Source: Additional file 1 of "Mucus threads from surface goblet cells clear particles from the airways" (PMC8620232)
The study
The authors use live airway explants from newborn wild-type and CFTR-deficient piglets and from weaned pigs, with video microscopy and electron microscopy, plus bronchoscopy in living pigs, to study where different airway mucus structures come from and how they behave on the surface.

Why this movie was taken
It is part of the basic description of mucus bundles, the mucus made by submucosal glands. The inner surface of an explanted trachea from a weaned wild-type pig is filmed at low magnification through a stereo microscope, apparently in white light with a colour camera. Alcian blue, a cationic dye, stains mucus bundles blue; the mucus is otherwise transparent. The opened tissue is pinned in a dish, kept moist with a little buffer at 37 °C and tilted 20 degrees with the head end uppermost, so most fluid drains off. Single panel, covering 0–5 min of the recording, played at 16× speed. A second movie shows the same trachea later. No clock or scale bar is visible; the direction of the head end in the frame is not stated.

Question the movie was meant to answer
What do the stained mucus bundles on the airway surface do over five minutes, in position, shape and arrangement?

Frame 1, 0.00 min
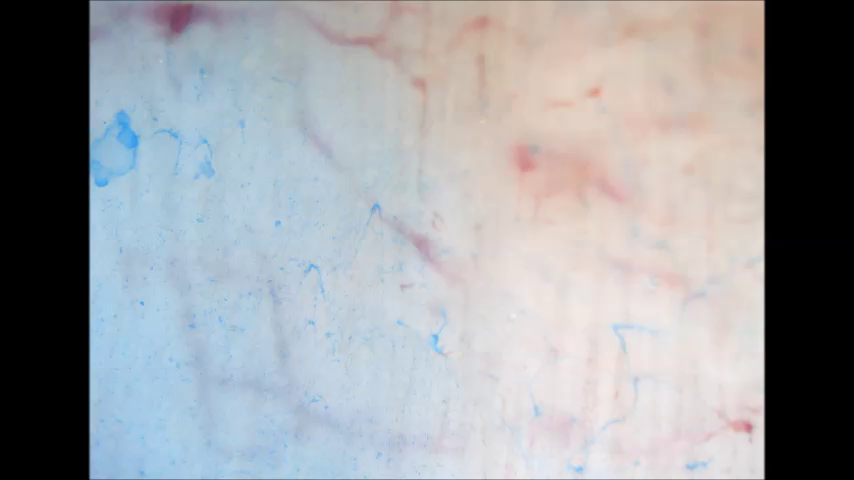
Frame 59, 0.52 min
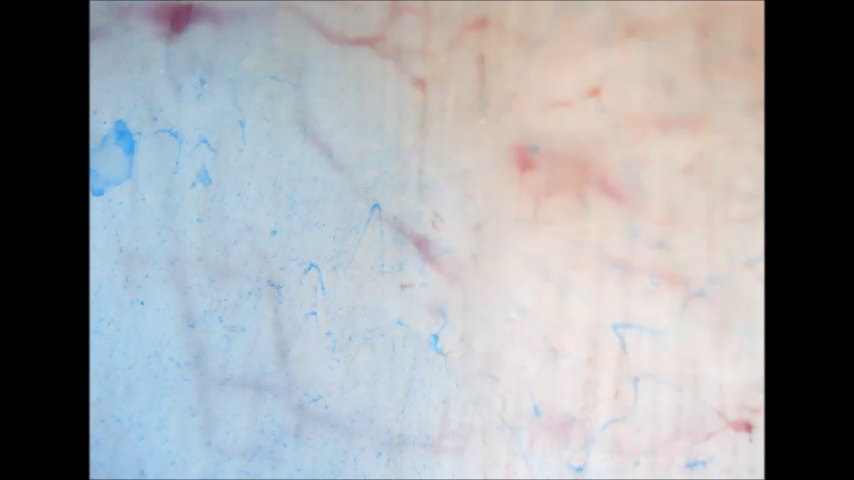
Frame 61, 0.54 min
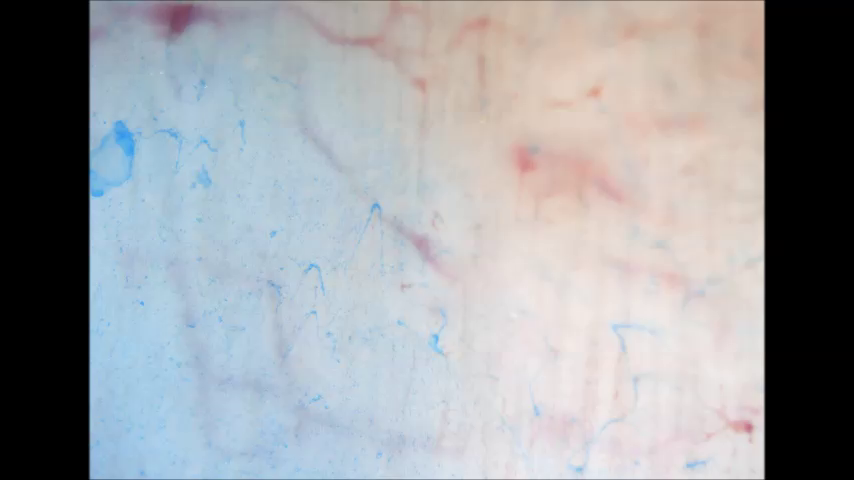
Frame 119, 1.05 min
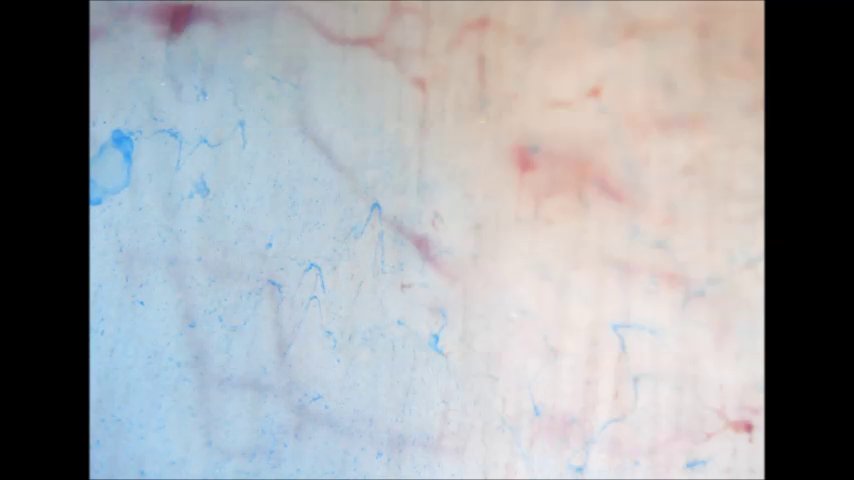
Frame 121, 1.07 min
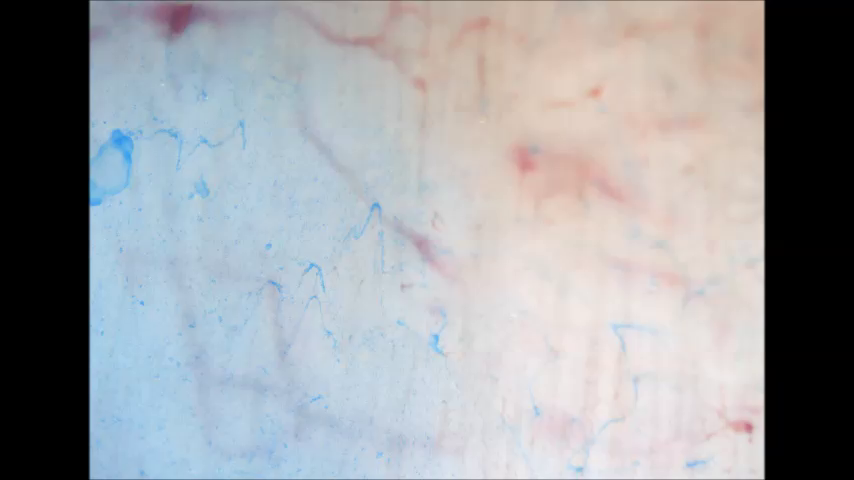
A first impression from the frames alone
Mucus recruitment to the bundle spreads stepwise away from the fixed V. The notes treat each captured strand as a separate event, but in order they form a sequence. The small arch beside the held hook climbs first (0-2.1 min). A second bend then climbs between the two hooks (about 2.3-2.66 min), then the tail beside the neighbouring hook's corner (about 3.3-3.7 min), then the fleck at the trailing end (about 4.1-4.35 min), and finally the separate strand farther downstream (4.46-5.0 min). The sites move mostly away from the large V, and several pieces are nearly still until their turn. Inference: each gathering step may take up slack and pass load to the next piece, like a zipper. A local condition such as fluid depth or ciliary activity could instead be changing across the surface. This would be a collective way of building a bundle from strands already on the surface. Only about five events are available, so the order could be chance. The former arch's hanging arm, absorbed toward the V between about 2.7 and 4.3 min, is an exception.

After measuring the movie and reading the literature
Mucus strands pile up, but not zipper-like
On a pig windpipe, strands of stained mucus move upward and pile onto a snagged mucus rope, but the apparent outward "zipper" order weakens once all the joinings seen are counted and is not repeated in a later movie of the same windpipe.

Two things come first. The tests that would settle the mechanism (cutting the bundle, measuring force, cilia or fluid depth) cannot be done on these movies, and only one trachea could be used for order.

Glands of the pig airway release ropes of mucus that move toward the throat. Here one rope is snagged at a few points, including a sharp inverted V, and gathers strands over five minutes. The first reader saw this gathering spread outward from the V like a zipper.

All five listed events are real, on stable tissue. But the first climb, the second bend and the reader's exception are the apex and two arms of one arch. Five other joinings were omitted: the neighbouring hook and far tail loop take shape by about 1.2 min, and the gap next to the V fills after the bend farther out. For the chosen five, order follows distance perfectly; for all ten, rho is 0.35 and p is 0.17. Thickening spreads from the middle hook both ways. Sites were read by eye.

Part of the reader's description stands. Three of the five events are nearly still and then speed up, and the bundle tightens locally after captures. Event 3 also begins shortly after event 2 ends. The bundle's lower corner shows no special shift at three captures, a weak test.

In the second movie of this trachea, five captures run near, near, far, middle, far. A knot with no visible link to the bundle moves headward; its tail retracts, and its speed rises from 32 to 205 px/min before it touches the bundle. A second piece keeps 26-51 px/min through captures elsewhere, but it hangs from a thread and speeds up at 4.5 min for unknown reasons, so it supports separate transport only partly. Tail retraction was seen in one of seven tracked pieces. File 4, another animal with beads, shows gathering on held mucus but is too crowded for order.

My reading, at about 65%, is separate headward transport, with local attachments deciding when each strand goes, and collection on a snagged bundle. Cilia as motor and tether release are inferred. An outward zipper keeps about 10%, short-range cooperation about 15%.

The source paper reports upward transport and aggregation in these movies, shown in Fig. 1B. The nearest paper opened, PMC5596833, already describes entanglement into thicker bundles and anchoring at several places; PMC10661087 describes pinning at unpredictable points. No paper on the order of joining was found. What is left is the timing in one trachea, which does not support an ordered process.

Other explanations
1. Outward zipper by load transfer (about 10%). FOR: perfect order of the chosen 5; waiting in 3 of 5; event 3 starts about 0.3-0.4 min after event 2 ends, and event 4 quickens after events 1-2; local tightening. AGAINST: 10-joining order rho 0.35; events 1 and 2 are one strand; far tail loop forms early; thickening goes both ways; movie 2 order differs. Test of the bundle's lower corner: total movement about 5 px, shifts at captures 0.35-1.6 px, within the 5-95% range of all windows, 3 captures usable. This test is weak and cannot exclude load without movement.
2. Short-range cooperation: a gathered strand tightens its neighbourhood and draws in what is attached nearby (about 15%). FOR: the arch hauls in its own leg and flecks, and the local tightening above. AGAINST: the corner test shows nothing distinctive. Cause untested.
3. Moving local condition, such as fluid depth or ciliary activity (about 8%). FOR: a round fleck drifts down at 23 px/min while strands climb. AGAINST: early capture at the far tail; no direct measurement.
4. Compression, staining or drift artefact (about 2%): stable tissue and continuous tracks argue against it; gradual staining could make a faint strand seem to appear.

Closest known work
Nearest: PMC5596833 (opened in passages): piglet bundles 'sometimes became entangled with each other and had a tendency to gather into even thicker bundles', move intermittently and are 'not only anchored in one end'. Same gathering and anchoring; no order of joining.
PMC10661087 (opened): weaned pig bundles zig-zag and are retained at unpredictable points; models breakable goblet-cell attachments for one strand, and cites strands interacting as a network. Differs: single-strand reorientation, not capture.
PMC9060506 (opened in passages): states cilia pull strands, which stretch, break and are swept up. Differs: CF pigs and disks.
PMC13345036 (opened in passages): 102 um particles stay still until strands capture them; lag linked to tethering. Differs: particles.
Left as new: only the timing of individual joinings in this one trachea, which does not support an ordered process.

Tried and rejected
- Rank order: perfect for the chosen 5, lost for 10.
- Corner movement at capture times: nothing distinctive, low power.
- My first reading of the heart-shaped piece as free was wrong: it hangs from a thread.
- My first statement that event 4 started before its trigger excluded only event 3 as trigger, not events 1-2.
- Automatic tail length of the knot: component fragments and merges, unusable; retraction is judged by eye.
- Half-rise times along the bundle: affected by keyframes and a drifting fleck crossing the path, used only for direction of thickening.
- Tracks that jumped to neighbouring mucus were cut (fleck after frame 300, arch apex sideways after 177, leg fleck after 263).
- A link from the arch's left leg to event 3: none visible in frames 304-350.
- File 4 for order of joining: too crowded.

